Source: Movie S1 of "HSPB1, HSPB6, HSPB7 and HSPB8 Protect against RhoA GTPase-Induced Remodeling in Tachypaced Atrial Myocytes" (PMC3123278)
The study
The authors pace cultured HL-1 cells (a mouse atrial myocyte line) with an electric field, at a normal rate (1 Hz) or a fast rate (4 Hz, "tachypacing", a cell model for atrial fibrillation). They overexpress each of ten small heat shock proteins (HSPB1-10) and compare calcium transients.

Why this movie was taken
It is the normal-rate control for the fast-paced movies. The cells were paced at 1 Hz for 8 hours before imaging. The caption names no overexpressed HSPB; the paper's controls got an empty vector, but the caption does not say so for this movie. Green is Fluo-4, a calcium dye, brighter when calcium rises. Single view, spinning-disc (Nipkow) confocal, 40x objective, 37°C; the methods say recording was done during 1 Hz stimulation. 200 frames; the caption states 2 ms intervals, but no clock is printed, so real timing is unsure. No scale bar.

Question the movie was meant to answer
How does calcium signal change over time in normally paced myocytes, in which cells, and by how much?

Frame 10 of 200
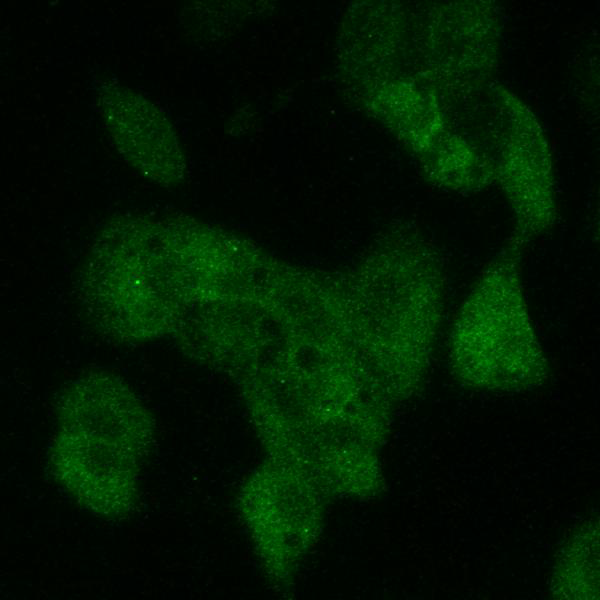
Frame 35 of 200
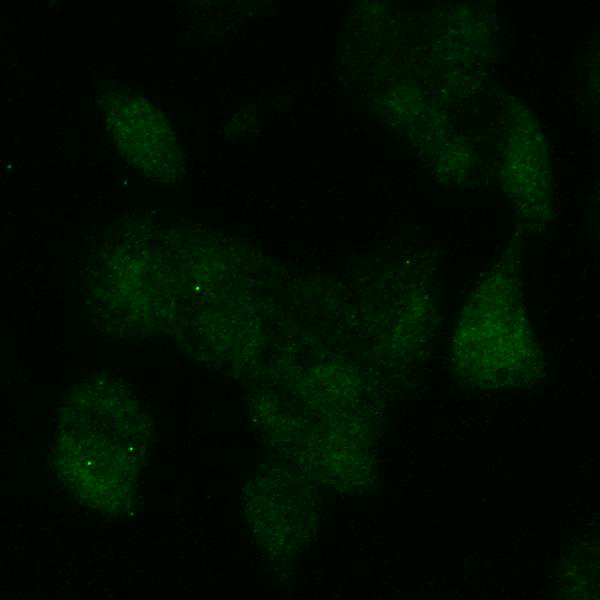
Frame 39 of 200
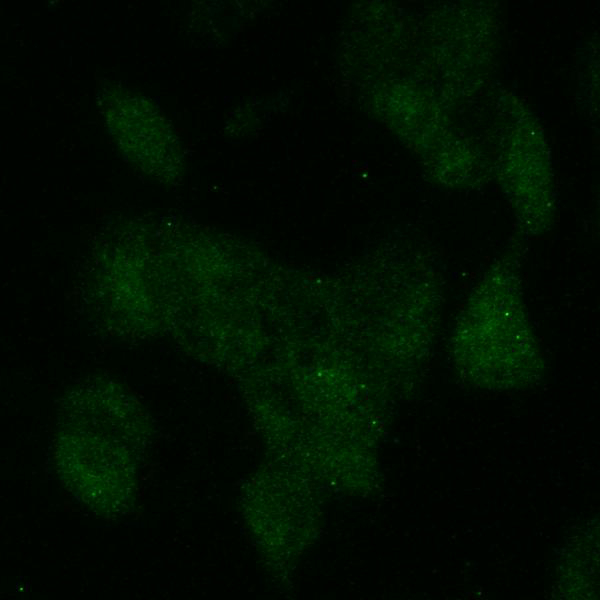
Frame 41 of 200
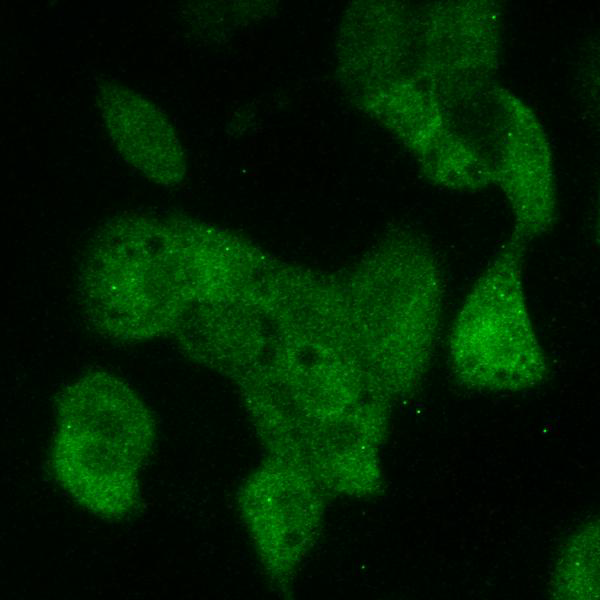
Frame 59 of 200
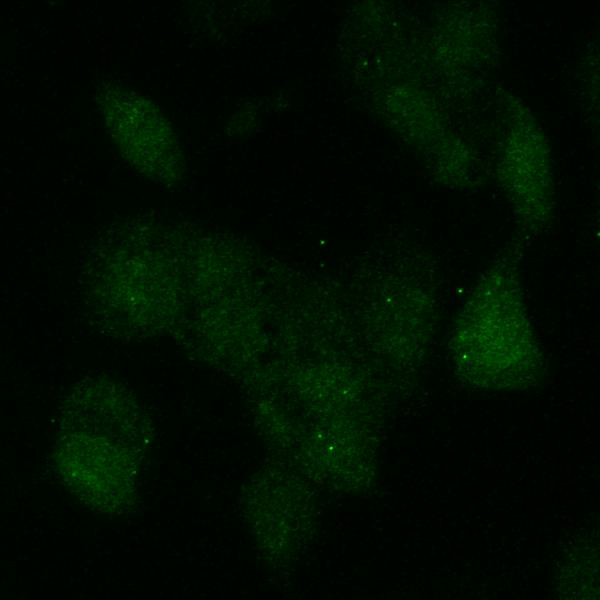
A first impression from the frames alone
Probable nuclei invert their contrast on every beat and hold calcium longer than the cytosol. Seen: dim ovals appear during upstrokes (10, 41, 101, 131, 161, 190), fill within about five frames, then stand out as brighter patches while the cytoplasm empties (18, 46, 109, 137, 143, 171, 200). The measured nucleus/cytoplasm ratio in the pair's lower cell swings from about 0.7 to 1.4. Established: nuclear calcium in ventricular myocytes rises late through pores and decays slowly. Inference: because nuclear decay occupies much of the beat, nuclei should summate at high rates before the cytosol does. A 4 Hz rhythm could then become a sustained nuclear signal acting on transcription, a possible route to tachypacing remodelling. This movie does not test that, and Fluo-4 can fluoresce more in nuclei, which may exaggerate the late overshoot.

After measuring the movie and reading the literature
Heart-cell nuclei lag the calcium beat
In beating mouse atrial cells, oval areas that are very probably nuclei light up later and fade more slowly than the rest of the cell, so they look dark early in each beat and bright later, as is already known in other heart muscle cells.

When a heart muscle cell beats, calcium floods the cytoplasm and is then pumped away. The first reader saw oval areas in HL-1 cells that are dark as each beat starts and bright as it fades, and read them as nuclei that hold calcium longer. Two things cannot be tested in these movies: there is no nuclear stain, and none I could time was recorded at 4 Hz.

The brightness pattern itself is real. Against a narrow ring of surrounding cell, 11 presumed nuclei grew relatively brighter from early to late in 66 of 66 beats. Eight of 11 inverted fully in every beat, two in some beats, and the spindle cell in none. Forty random ovals in the same movie gave a median change of x0.98 and a maximum of 1.30; ten of 11 nuclei exceeded that, three only just. Maps from alternate beats agree at r=0.97.

A lag test separates delay from mere dye brightness. At the same ring brightness, the nucleus was brighter on the way down than on the way up, beyond the sham 95th percentile, in ten of 11. Half-decay was longer in all 11, though only slightly in two.

The effect repeats clearly in movies S3 and S8, weakly in S9, where the lag test fails, and not in S2, where transients are nearly lost. S7 could not be timed.

The best explanation is passive filling and emptying through nuclear pores. A simple delay filter fits most of the trace (R2 0.83-0.97), but its gain ranges from 0.67 to 2.08, so dye differences may contribute. The route was not perturbed and remains inferred, as does nuclear identity.

The reader's wider idea, that nuclei summate at 4 Hz and drive remodelling, is untested. All four timed movies of 4 Hz-conditioned cells beat every 30 frames, and Methods state 1 Hz recording. Slow nuclear decay makes summation plausible and no more.

The source paper plots single traces per cell and means, never a nuclear region. The lag is nevertheless established: the nearest paper opened, PMC4405540, shows it in mouse ventricular cells at 1 Hz with a nucleus-targeted sensor, and PMC6373492 in rat. The review PMC10046765 already describes nuclear build-up on fast pacing, and CaMKII-HDAC4 signalling in dog atrial cells in fibrillation. What is left as new is one more cell line, so I score it low.

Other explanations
1. Dye effect alone: brighter Fluo-4 or different affinity in nuclei. If the nucleus followed cytosol instantly, its brightness would be the same on rise and fall at equal cytosol brightness. It is not in 10 of 11. As sole cause about 5%. It can still stretch decay; PMC6373492 notes the affinity difference but says slower nuclear decay persists after calibration.
2. Movement or focus. Shifts 0.2 px or less in right lobe and taper; up to 1.45 px late in the pair, where contrast inversion may itself cause the estimate. Focus change was not tested separately. About 3%.
3. Slow overlapping cells. Possible for single patches and likely for the large left patch; about 5% overall.
4. Flicker or compression: shams centre on 0.98-1.01. About 1%.
5. Release from the nuclear envelope: not tested, not needed; about 5% as a contributor.

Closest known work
Nearest: PMC4405540 (opened, passages). Neonatal mouse ventricular myocytes, 1 Hz, Fluo-4 and nucleus-targeted GECO: nuclear transient peaks later and falls slower, attributed to pore diffusion. Same phenomenon, other cell type; left as new: only the HL-1 line.
PMC6373492 (opened, passages): rat ventricular, Fluo-4, 1 Hz, same lag; gives the dye caveat.
PMC10705675 (opened, passages): nuclear and cytosolic transients in rat ventricular and atrial cells; slow nuclear decay described for a ventricular cell.
PMC10046765 (review, opened, passages): greater diastolic nuclear build-up on faster pacing; nuclear calcium accumulation, slower nuclear decay and CaMKII-HDAC4 signalling in dog atrial cells in AF, and diastolic nuclear rise with in vitro tachypacing. Contains the reader's hypothesis. Its primary papers were not opened.
PMC3596315 (opened, keyword only): HL-1 Fluo-4 imaging; no nuclear passage.

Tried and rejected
Broad cytoplasm masks replaced by local rings. First seven sham ovals (x0.83-1.13) replaced by 40 random ones per movie, whose spread is wider (up to 1.30). My earlier statement that S9 repeats the effect is narrowed: it fails the lag test against shams. Earlier count of about 5 of 11 inversions came from broad masks; local rings give 8 of 11 in every beat. S2 as evidence that tachypacing abolishes the lag: rejected, transients too small and only one movie. Comparing 1 Hz and 4 Hz histories: not made, one field each. The 2 ms interval as real: rejected.

